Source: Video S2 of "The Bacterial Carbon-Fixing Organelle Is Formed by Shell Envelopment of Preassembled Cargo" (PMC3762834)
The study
The authors use live-cell fluorescence microscopy of the cyanobacterium Synechococcus elongatus PCC 7942 to study how carboxysomes are assembled. Carboxysomes are protein compartments, about 100 nm across, in which a shell encloses the carbon-fixing enzyme RuBisCO.

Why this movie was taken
To follow cargo and shell in the same living cells. The two-colour strain carries RbcL-mOrange (RuBisCO large subunit, IPTG-inducible, shown in green) and CcmK4-GFP (shell protein, constitutive promoter, shown in red). Note that the display colours do not match the fluorophore names; overlap looks yellow to orange. Imaging began about 3 h after induction. Cells lie on a BG11 agarose pad and are imaged with a 100x objective. Single panel, one frame every 5 min; the printed clock runs from 0.0 to 13.7 hrs. Scale bar 2 µm. White asterisks added by the authors appear about 1 µm above selected carboxysomes; they are annotations, not signal.

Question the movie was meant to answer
How do the RuBisCO and shell protein signals at individual foci change over time, and how do they relate to each other in place and timing?

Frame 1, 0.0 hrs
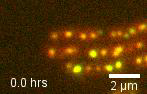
In *Synechococcus elongatus*, carboxysomes package RuBisCO behind a protein shell. Bicarbonate pumped into the cell enters them and carbonic anhydrase converts it to CO2, so the enzyme works in concentrated substrate. CcmM crosslinks RuBisCO into a dense cargo, and CcmK proteins tile the shell facets. From other work, a ParA-type system spaces carboxysomes along the cell, helping both daughters inherit some. Here RbcL-mOrange reports cargo made since induction, about 3 h earlier, whereas CcmK4-GFP is made continuously and can mark older shells too. The movie asks whether cargo and shell gather together or one after the other.

The cells, lying in roughly parallel rows, already hold many carboxysomes. Most foci carry both proteins and sit in lines along the cells' long axes, over a CcmK4 haze that probably includes unassembled shell protein. Cargo-to-shell ratio varies widely: a few foci are intensely RbcL-rich, many are more shell-weighted, and a few dim ones in the upper row show mainly RbcL. The RbcL-rich foci are probably where new RuBisCO has concentrated, perhaps as young assemblies, but one frame cannot give their age or order of assembly. At 100 nm, carboxysomes fall below the resolution limit, so overlap does not prove enclosure, and spot size mostly reflects brightness.

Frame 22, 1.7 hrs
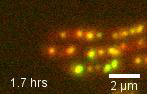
The carboxysome population stays mobile, but the RbcL-rich assemblies are slow to change. The largest, in the lower row, remains bright and nearly in place, so its cargo concentration lasts for well over an hour. Its RbcL signal extends beyond its CcmK4 on one side, though a small shift between channels could do the same. Further along that row, two RbcL-rich bodies about 0.6 µm apart draw in to about 0.4 µm within the first hour or so and stay side by side without rounding into one. The RbcL-rich focus in the middle row holds steady for over an hour, then dims and becomes uneven, with faint CcmK4 on one flank. Cargo may be starting to leave or reorganize there, but movement out of focus is possible and no separate carboxysome has emerged.

In the upper row, two mixed foci draw together at about 1.2 h and stay unresolved, which need not mean fusion. The dim RbcL-weighted focus further along that cell nearly doubles its RbcL signal while its CcmK4 stays close to the surrounding haze. It looks mixed when it lies against the pair, as at 1.7 h, and RbcL-weighted when it stands apart, as at 1.3 h, so cargo is accumulating there without a lasting gain of shell.

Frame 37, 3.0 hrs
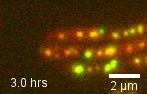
RuBisCO cargo keeps accumulating where little shell is present. In the upper row, the dim focus followed since the start stands clear of its neighbours by 2.2 h, then shifts toward the cell's side, and stays strongly RbcL-weighted to 3.0 h. Its RbcL is now more than twice its starting level, while its CcmK4 remains close to the haze around it. This fits new cargo gathering before shell arrives, although an older shell too dim to see cannot be excluded.

Elsewhere the induced RuBisCO also reaches existing carboxysomes: in the next cell along the upper row, the RbcL share of the mixed foci rises while their CcmK4 holds level. The middle-row RbcL-rich focus dims around 2.3–2.6 h, then is compact and bright again at 3.0 h without having released a visible carboxysome. That recovery weakens my earlier suggestion of cargo leaving and favours movement in depth. Its CcmK4 does not recover with its RbcL, and the bright lower-row assemblies show a similar small fall in CcmK4 relative to RbcL, so this shift is shared between cells rather than special to one body.

Further along the middle row, a CcmK4-dominated focus persists with little RbcL. It is probably an older carboxysome filled with unlabelled RuBisCO, or a shell-protein cluster. The lower-row assemblies stay bright and nearly stationary, with no budding or shell gain.

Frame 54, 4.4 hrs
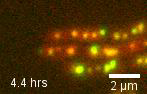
The cargo-like focus at the side of the upper row goes on growing: its RbcL is now nearly three times its starting level, a steady rise that fits induced RuBisCO condensing onto one body. Its CcmK4 stays near the haze until about 3.8 h, then rises modestly by 4.2–4.4 h. Even so it remains far more RbcL-weighted than the ordinary carboxysomes in its cell, and it stays separate from its nearest neighbour. Cargo before shell is therefore the better reading, with at most a first small addition of shell.

The middle-row assembly gains both signals together from about 3.2 h, after its dim spell, so it is growing or returning to focus rather than simply adding shell. By 3.9 h it stretches across the cell, with an RbcL-rich extension on one side and a mixed body on the other; the two parts remain joined at 4.4 h. It also shifts along and across the cell in this time. A budding cargo piece, two overlapping bodies, or movement between the two exposures could each give this look, and no carboxysome has separated.

An unresolved pair in the upper row separates into two mixed foci at 4.4 h, so proximity there was not fusion. The lower-row assemblies remain largely unchanged.

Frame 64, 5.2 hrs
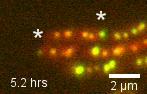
RuBisCO-rich assemblies keep their cargo while ordinary carboxysomes shuffle around them. The authors now mark the cargo-like focus at the side of the upper row. Its centre carries some CcmK4 until about 4.8 h, but it is strongly RbcL-weighted again at 5.0–5.2 h, as it shifts toward the cell's midline and its RbcL reaches about three times the starting level. Cargo is thus still outpacing shell there.

The second mark picks out a dim, RbcL-weighted focus at the tip of the middle-row cell. It became detectable at about 3.5 h and has brightened slowly since, probably a small cargo aggregate growing at the pole, although drift into focus could look the same.

The stretched middle-row assembly becomes compact and more evenly mixed, without splitting. The mixed focus appearing beside it at 5.2 h comes from the near end of the neighbouring cluster, which was still joined at 5.1 h. This looks like crowded carboxysomes moving apart rather than budding from the RbcL-rich body.

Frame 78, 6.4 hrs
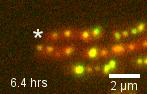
Shell protein appears to be joining a small RuBisCO assembly at the tip of the middle-row cell. The marked focus there stays dim and RbcL-weighted until about 5.8 h, then brightens and gains CcmK4 from 6.0 h, becoming clearly mixed by 6.4 h. It remains separate from its nearest neighbour, so this is cleaner evidence for cargo before shell than the crowded upper row gives. Some brightening could still come from movement into focus, but that alone need not change the protein ratio.

The marked upper-row focus becomes broad and dim at 5.4–5.7 h, then compact with a mixed centre by 6.0 h. At 6.4 h it is uneven, with RbcL still prominent on the side away from its neighbour. Shell may be covering part of the cargo, although another carboxysome could overlap it.

The large middle-row assembly slowly gains relative CcmK4 without splitting, so shell recruitment need not bring immediate budding. The lower-row RbcL-rich assemblies barely change.

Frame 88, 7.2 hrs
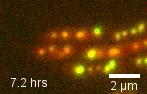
Shell protein now appears to be part of both followed assemblies, though not to the same degree. The small assembly at the tip of the middle-row cell keeps its CcmK4 through 7.2 h, and its protein balance now resembles that of ordinary carboxysomes nearby. It stays resolvable from its neighbour even at their closest, around 6.8 h, so the shell gain seen at 6.4 h was not a passing overlap.

The upper-row assembly has a mixed centre from about 6.7 h. By 7.2 h its neighbour has moved off toward the cell tip, leaving it isolated with a mixed centre and an RbcL-weighted rim. Neighbour overlap therefore cannot explain all its CcmK4, but the assembly remains cargo-rich, and its shell is probably incomplete.

The CcmK4-weighted focus beside the large middle-row assembly rejoins its crowded cluster by about 6.8 h, further evidence that it did not bud from that assembly. The lower-row RbcL-rich assemblies persist unchanged.

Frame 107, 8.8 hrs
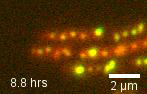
A small cargo body has appeared beside the large RbcL-rich assembly in the middle row and now seems to be taking on shell. A dim focus, newly marked by the authors, becomes visible between the assembly and the end of its cell at about 7.4–7.7 h. It lies 0.6–0.8 µm away from the first, and its RbcL nearly doubles by 8.6 h. From 8.7 to 8.8 h its CcmK4 rises faster than its RbcL, so shell follows cargo at that spot. A piece of cargo could have left the large assembly carrying little shell, but no neck or pinching is visible and it brightened gradually at a distance, so independent assembly, drift into focus or the arrival of a shelled carboxysome also remain possible. The large assembly stays bright, so any cargo loss was small. A CcmK4-weighted focus on its other side probably came from the crowded cluster again, which has begun to move away.

In the upper row, the broad mixed focus resolves into two by 7.5 h. Four carboxysomes are almost evenly spaced by 8.8 h, as active positioning would produce. The cargo-rich assembly there has a larger mixed body but keeps an RbcL-weighted edge, consistent with incomplete shell, although channel offset could contribute.

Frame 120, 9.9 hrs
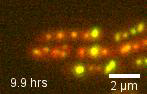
The marked focus beside the large middle-row assembly completes its change from cargo-weighted to shell-weighted. Its CcmK4 climbs steeply to about 9.1 h and then stays high to 9.9 h, near the top of the display range, while its RbcL rises no further, so the gain first seen at 8.8 h was sustained. It stays about 0.8 µm from the assembly, making spillover a less likely explanation, and its balance now resembles the ordinary carboxysome on the assembly's other side. This fits cargo gathering first and recruiting shell afterward, but it does not show that the focus came from the assembly, which stays bright and shows no neck. On the far side, the crowded cluster has moved about 1 µm away since 7.2 h, leaving a stretch of thinner CcmK4 haze, possibly where this cell will divide.

In the upper row, the RbcL-weighted side of the cargo-rich assembly shrinks from about 9.2 h, leaving a mostly mixed body with a fainter RbcL rim. Its neighbour is still about 0.8 µm away then and comes within about 0.5 µm only at 9.9 h, so shell recruitment probably preceded that approach. No new carboxysome separates from it.

The lower-row assemblies stay cargo-rich.

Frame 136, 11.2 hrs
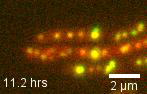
The upper-row assembly looks polarised, with shell on one part and exposed cargo on another. Its neighbour comes almost into contact at 10.2–10.3 h, when the assembly is broad and dim, then moves away again and is about 0.9 µm off by 11.2 h, so no lasting fusion occurred. From about 10.8 h RbcL gathers again on the side facing away from the middle row, where an RbcL-weighted edge lay at 8.8 h, and at 11.2 h it forms a distinct cap on a bright mixed body. The cap may be new RuBisCO condensing on, or cargo protruding from, a partly shelled body, perhaps before budding. A second overlapping body is possible, but the middle-row assembly shows no matching offset, which argues against channel shift alone.

The marked focus beside that assembly stays CcmK4-weighted and about 0.8 µm away, and is more compact by 11.2 h, consistent with retained shell. In the lower row, the two cargo-rich bodies that came together early in the movie now form one elongated mass and have still not rounded up. Slow merging fits RuBisCO–CcmM condensates made in vitro, which are nearly immobile and fuse slowly (PMC8580825).

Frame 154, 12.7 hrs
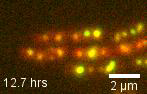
The cargo-rich cap on the upper-row assembly has become a separate body, the clearest sign so far of RuBisCO budding. The cap stays attached through 11.7 h while shifting toward the cell tip, is barely joined at 12.0 h, and by 12.2 h has separated as a dim, RbcL-weighted focus. It is compact and about 0.9 µm away at 12.5 h, leaving a compact, mixed parent. This strengthens the budding reading of the 11.2 h cap, though an overlapping body leaving is not fully excluded.

The freed cargo starts with little CcmK4, so it probably left incompletely shelled. At 12.7 h it is brighter and more mixed, about 0.6 µm from the parent, but a small carboxysome previously between them is no longer resolved, so overlap could explain that gain.

The middle-row marked focus keeps its shell-weighted balance. The break in CcmK4 haze just beyond it has been there since the start and is probably the boundary with the next cell, so this focus formed near the end of its own cell. The lower-row elongated assembly stays joined.

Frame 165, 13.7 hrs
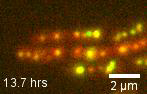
The budded RuBisCO in the upper row still lacks much shell about 1.5 h after separating. By 12.9 h it is clearly RbcL-weighted again, and a small mixed carboxysome becomes resolvable on its side away from the parent, so its more mixed look at 12.7 h probably came from overlap with that carboxysome. The freed cargo nearly touches its parent at 13.1–13.2 h, separates by 13.3 h and ends about 0.5 µm away, so it stays a distinct body while the parent keeps its mixed composition.

The marked middle-row focus remains shell-weighted, about 0.8 µm from the large assembly, although both look softer at 13.7 h, perhaps from focus drift. The boundary beyond it persists while the tip cell of that row goes on extending. In the upper row, CcmK4 haze now thins between the outer two carboxysomes and the rest, possibly a new division site that would leave the parent and its freed cargo in the same daughter.

Overall, cargo gathers before most shell in the clearest cases. Shell gain need not accompany separation, because the freed cargo remains shell-poor. The lower-row assemblies, still cargo-rich at the end, show that such bodies need not bud within this time.

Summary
*Synechococcus* concentrates CO2 around RuBisCO by enclosing the enzyme in carboxysomes. Most foci carry both RbcL and CcmK4 from the start, so established carboxysomes coexist with a few RbcL-rich bodies. In the upper row, a dim RbcL-weighted focus is present from the first frame. Its RbcL roughly triples by 4.8 h while its CcmK4 rises only modestly; CcmK4 then rises at about 6–7 h and stays up after its neighbour leaves, and again from 9.2 h. An RbcL cap forms on it at 11.2 h and by 12.2 h is a separate focus, still shell-poor at 13.7 h. At the middle-row tip, a dim RbcL-weighted focus detectable from about 3.5 h gains CcmK4 at 6.0–6.4 h and keeps it. Beside the large middle-row body, a dim focus appears 0.6–0.8 µm away at 7.4–7.7 h and becomes shell-weighted at 8.7–9.1 h; its origin was not seen. The large body itself carries both proteins throughout and brightens in both between about 3 and 7 h. Carboxysomes in the upper and middle rows spread toward the extending cell tips. The lower-row bodies stay cargo-rich and nearly fixed, apart from two that draw together in the first hour or so.

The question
The movie answers this partly. In the clearest cases RbcL concentrates first and CcmK4 rises at the same place later: at the middle-row tip (cargo from 3.5 h, shell at 6.0–6.4 h), in the upper-row body (cargo from the start, most shell after about 6 h) and beside the large middle-row body (cargo at 7.4–8.6 h, shell by 9.1 h). The wait lasts one to several hours, while the main shell gain can take under an hour. This matches the inside-out route described for β-carboxysomes (PMC7382273). Shell gain and separation are not tightly linked: the upper-row body gains shell before its cap leaves, and the cap leaves without sustained shell gain by 13.7 h. Cargo before most shell is well supported; budding is suggested by one visible separation. RbcL reports only cargo made since induction, overlap cannot show enclosure, the brightest bodies saturate the display, and a slow drift in protein ratio shared by bright bodies in the middle and lower rows limits what their small changes mean.

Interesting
1. The middle-row tip advances about 1.7 µm and the upper-row tip about 1.2 µm, while the lower-row cell does not extend, has weaker CcmK4 haze and keeps static cargo bodies. Assembly may need growth or free shell protein, so their failure to bud may reflect an inactive cell, which qualifies my 13.7 h conclusion. I am fairly sure of the difference, less of its cause. Phase imaging, a viability marker and inducible CcmK4 would test it.

2. Cargo-rich bodies stay bright beside the separated foci, so one body may seed several carboxysomes, or new RuBisCO may replace what leaves. Two lower-row bodies stay in contact for about 12 h without rounding up, as nearly immobile condensates would. This is tentative. Photoconverting RbcL in the parent would show whether its material enters later foci.

3. The marked middle-row focus ends with high CcmK4 and no more RbcL than at 9 h, although it began as dim cargo. Closing of the shell may stop further loading with RuBisCO, or an older, shell-rich carboxysome may have taken its place. I am sure of the weighting, not the cause. Pulse-labelling RbcL after shell arrival and correlative electron microscopy would distinguish them. The focus lies near a cell boundary that is present from the first frame.

